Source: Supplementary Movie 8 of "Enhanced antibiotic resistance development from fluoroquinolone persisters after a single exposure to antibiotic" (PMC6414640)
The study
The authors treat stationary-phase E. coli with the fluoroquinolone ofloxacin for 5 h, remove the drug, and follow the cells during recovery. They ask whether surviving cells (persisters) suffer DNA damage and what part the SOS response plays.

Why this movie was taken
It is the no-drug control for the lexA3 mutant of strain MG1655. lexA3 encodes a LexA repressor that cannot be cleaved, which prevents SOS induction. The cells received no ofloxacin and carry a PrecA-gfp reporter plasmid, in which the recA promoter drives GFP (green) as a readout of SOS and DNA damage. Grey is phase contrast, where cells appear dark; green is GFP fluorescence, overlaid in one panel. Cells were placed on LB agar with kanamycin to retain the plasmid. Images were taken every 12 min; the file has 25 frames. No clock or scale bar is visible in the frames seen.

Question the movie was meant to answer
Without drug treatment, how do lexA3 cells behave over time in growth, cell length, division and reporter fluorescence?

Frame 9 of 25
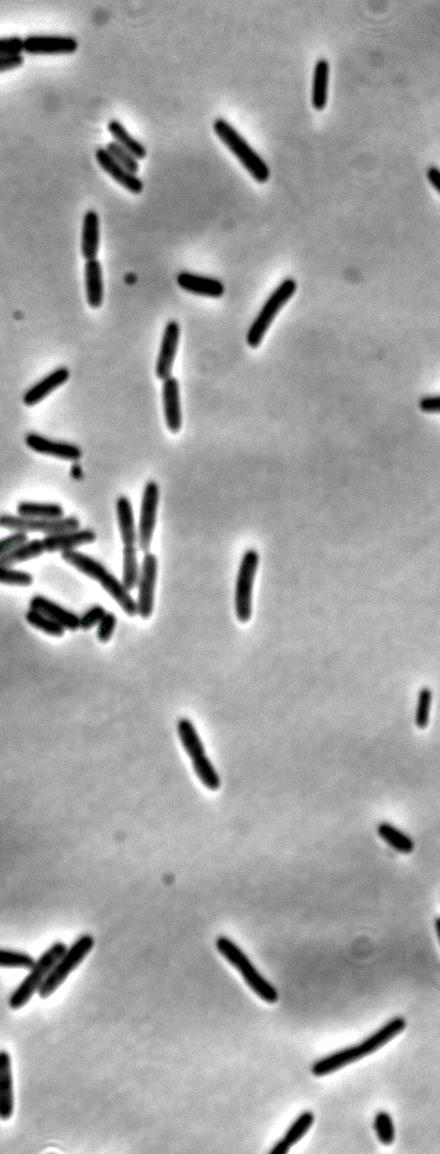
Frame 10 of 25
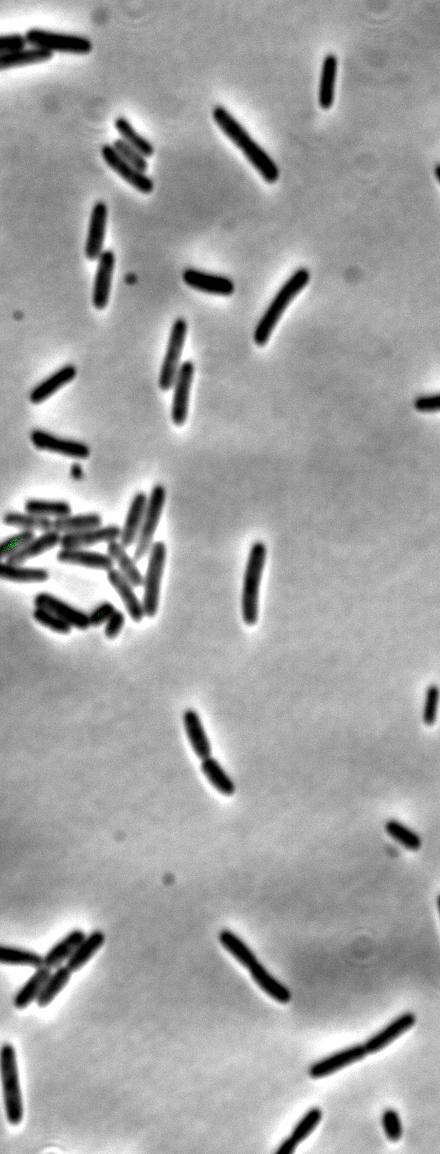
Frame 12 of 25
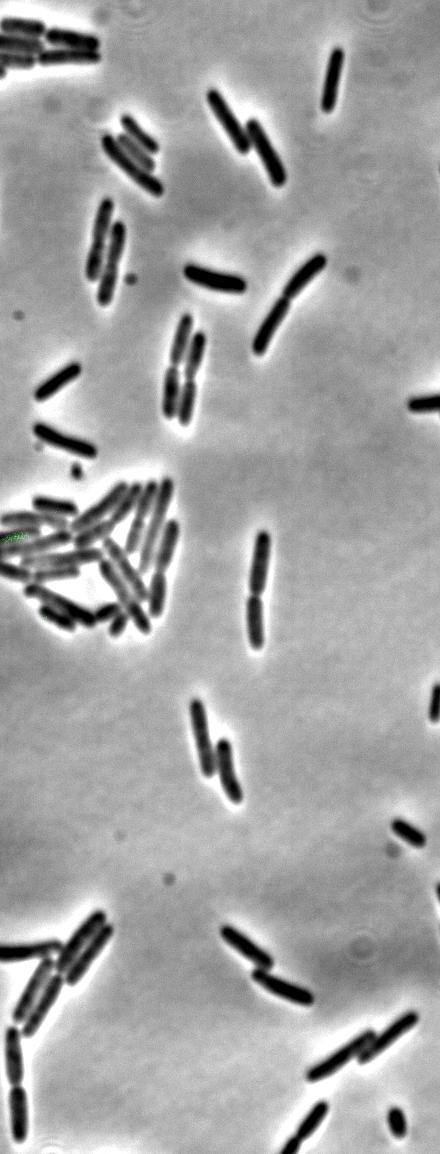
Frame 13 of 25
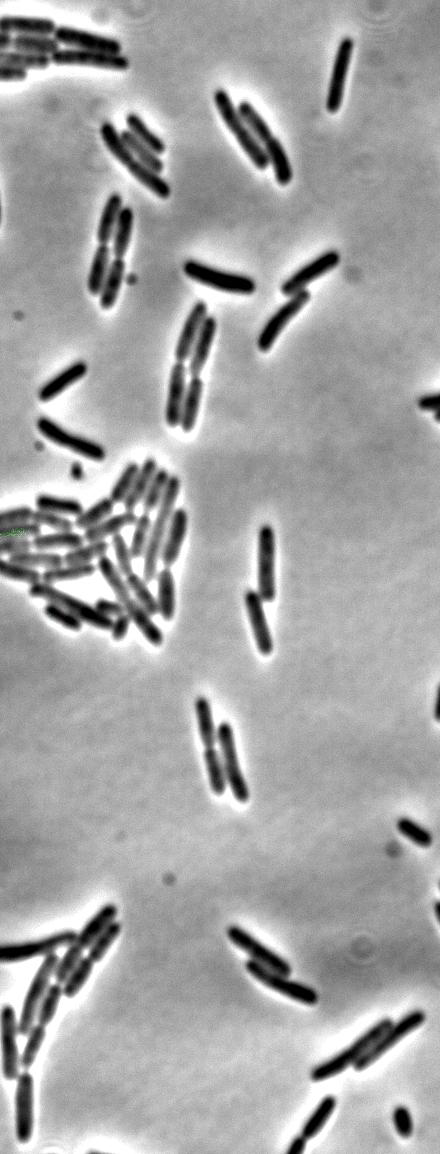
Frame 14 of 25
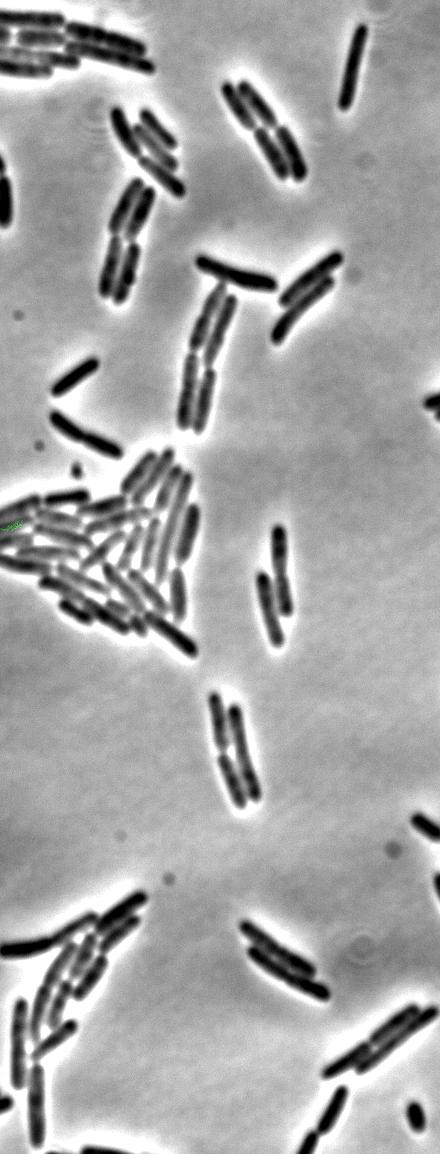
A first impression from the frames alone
A family that divides among the first then appears to stall together, probably cousins from one early-waking founder. Seen: the tall upright rod of the central cluster divides first in its group (frame 8). Its lower daughter seems to divide by frames 11-12 into two dark sisters, and its upper daughter seems to become the long pale rod. From about frame 13 to frame 20 all three lengthen little and do not clearly divide, and the dark sisters become thick or spindle-shaped, while adjacent lineages divide repeatedly. The notes treated the pale rod and its dark neighbour as separate slow cells and did not link them by descent or include the lower sister. In frames 23-25 unusually long parallel rods lie near the same place and could be their later fate, but I cannot trace that securely. Inference: a shared ancestor suggests an inherited cause. On kanamycin, one possibility is loss of the reporter plasmid, followed by dilution of the resistance enzyme; others are unrepaired DNA damage that lexA3 cannot answer with SOS, or an inherited metabolic defect. Waking early and then arresting differs from simple long lag.

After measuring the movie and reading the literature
One bacterial family grows, divides, then nearly stalls
In an untreated control movie, one E. coli founder grows and divides at an ordinary pace, and then all three of its descendants slow to a near halt within about an hour and a half while the cells around them keep multiplying; why is not tested.

What is missing comes first: no plasmid label, nucleoid label or kanamycin-free pad exists here, so the cause is untested. What is seen is one family.

In this no-drug control of SOS-blocked (lexA3) E. coli, a founder at the right edge of the central cluster divides at frame 7-8, and its lower daughter divides again at frames 11-12. The descent is visible at every step. The upper daughter does not divide again up to frame 21 and becomes a rod of 132 px by frame 20.

Family growth falls smoothly: 0.20-0.22 doublings per 12-minute frame at frames 8-11, 0.13 by 11-13, 0.08 by 13-15, 0.04 by 15-17 and 0.01-0.03 afterwards. All 3 of 3 branches slow, but not in strict step: over frames 15-19 one gains nothing, the others about 0.03 and 0.07. The same ruler gives 0.27-0.34 for adjacent cells; an isolated microcolony grew 0.23 by area, and the covered field about 0.16. None of 10 other measured founders clearly stalled, although one slowed by area while visibly dividing. Two details of the first reading fail: the sisters are no wider than other edge cells, and the founder divides early mainly because it began long.

A shared ancestor suggests an inherited factor. The pads carry 50 ug/mL kanamycin, the resistance sits on a low-copy reporter plasmid family, and the passage on the 20 h growth step mentions no kanamycin. A founder short of plasmid would grow on leftover enzyme and then fade; I give this about 40%. The staggered timing and the unequal lengths of the branches count against it.

Chromosome damage in an SOS-blocked cell is nearly as likely, about 33%. Two groups in untreated delta-recA (Movie 6) grow about five- and elevenfold in windowed area and stop (one window includes a second small founder). Wild type shows one weak case, in which one sister later divides. Crowded colonies were not tracked cell by cell, so strains cannot be compared.

The paper does not report the stall in anything I could read: Fig. 2k ends near 150 minutes, and untreated cells were measured only until division or crowding. Supplementary Fig. 5b could be read only as a caption. Continued growth after losing a resistance gene under drug is known. What is left is one well-measured pedigree of unknown cause.

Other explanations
(1) Unrepaired or inherited chromosome damage in an SOS-blocked cell, about 33%. For: the clearest repeats, 2 groups, are in delta-recA, where inviable progeny are expected (established knowledge); U elongates without dividing; the branches differ somewhat in timing. Against: all 3 branches slow, although segregating damage would often spare one; a weak case in wild type. Untested. (2) Other inherited defect such as a slow-growth mutation or a metabolic fault, about 15%. For: shared ancestor. Against: growth was ordinary until about f11. Untested. (3) Local effect or chance (crowding, contact, laser), about 10%. For: the three cells are adjacent. Against: touching neighbours grow and divide in the same frames, and the family lies at an open edge. (4) Tracking or optical error, about 2%. Against: continuity at every frame and a positive control with the same ruler.

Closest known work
Nearest opened: PMC10262074 (matching passages), which summarises Koganezawa et al. 2022 (PMC9090333, not opened): resistance gene deleted in single E. coli under the drug, and a small fraction of deleted cells continue growing. Same: growth after losing a resistance gene under drug, followed in single cells. Differs: induced chromosomal cat deletion; here any plasmid loss is only inferred. PMC10960800 (opened): plasmid copy noise sets survival and filamentation under ampicillin; no stalled-family pedigree in the passages read. Abstract only: PMC10899753 (cells losing a ccd plasmid filament and induce SOS) and PMC7307788 (models of phenotypic delay). Left as new: only this one pedigree in an undrugged lexA3 control, without a shown cause.

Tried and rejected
Thickening of the sisters: not different from other edge cells. Exceptional early waking: mostly the founder's starting length. GFP as a plasmid proxy: zero in most founders, uninformative. Automatic arrest detector: most flags in other movies were merging or phase-paling artefacts, and it ran on isolated objects only, so its silence is weak evidence. General late slowdown: rejected for f13-20, as field coverage and nearby colonies keep growing.

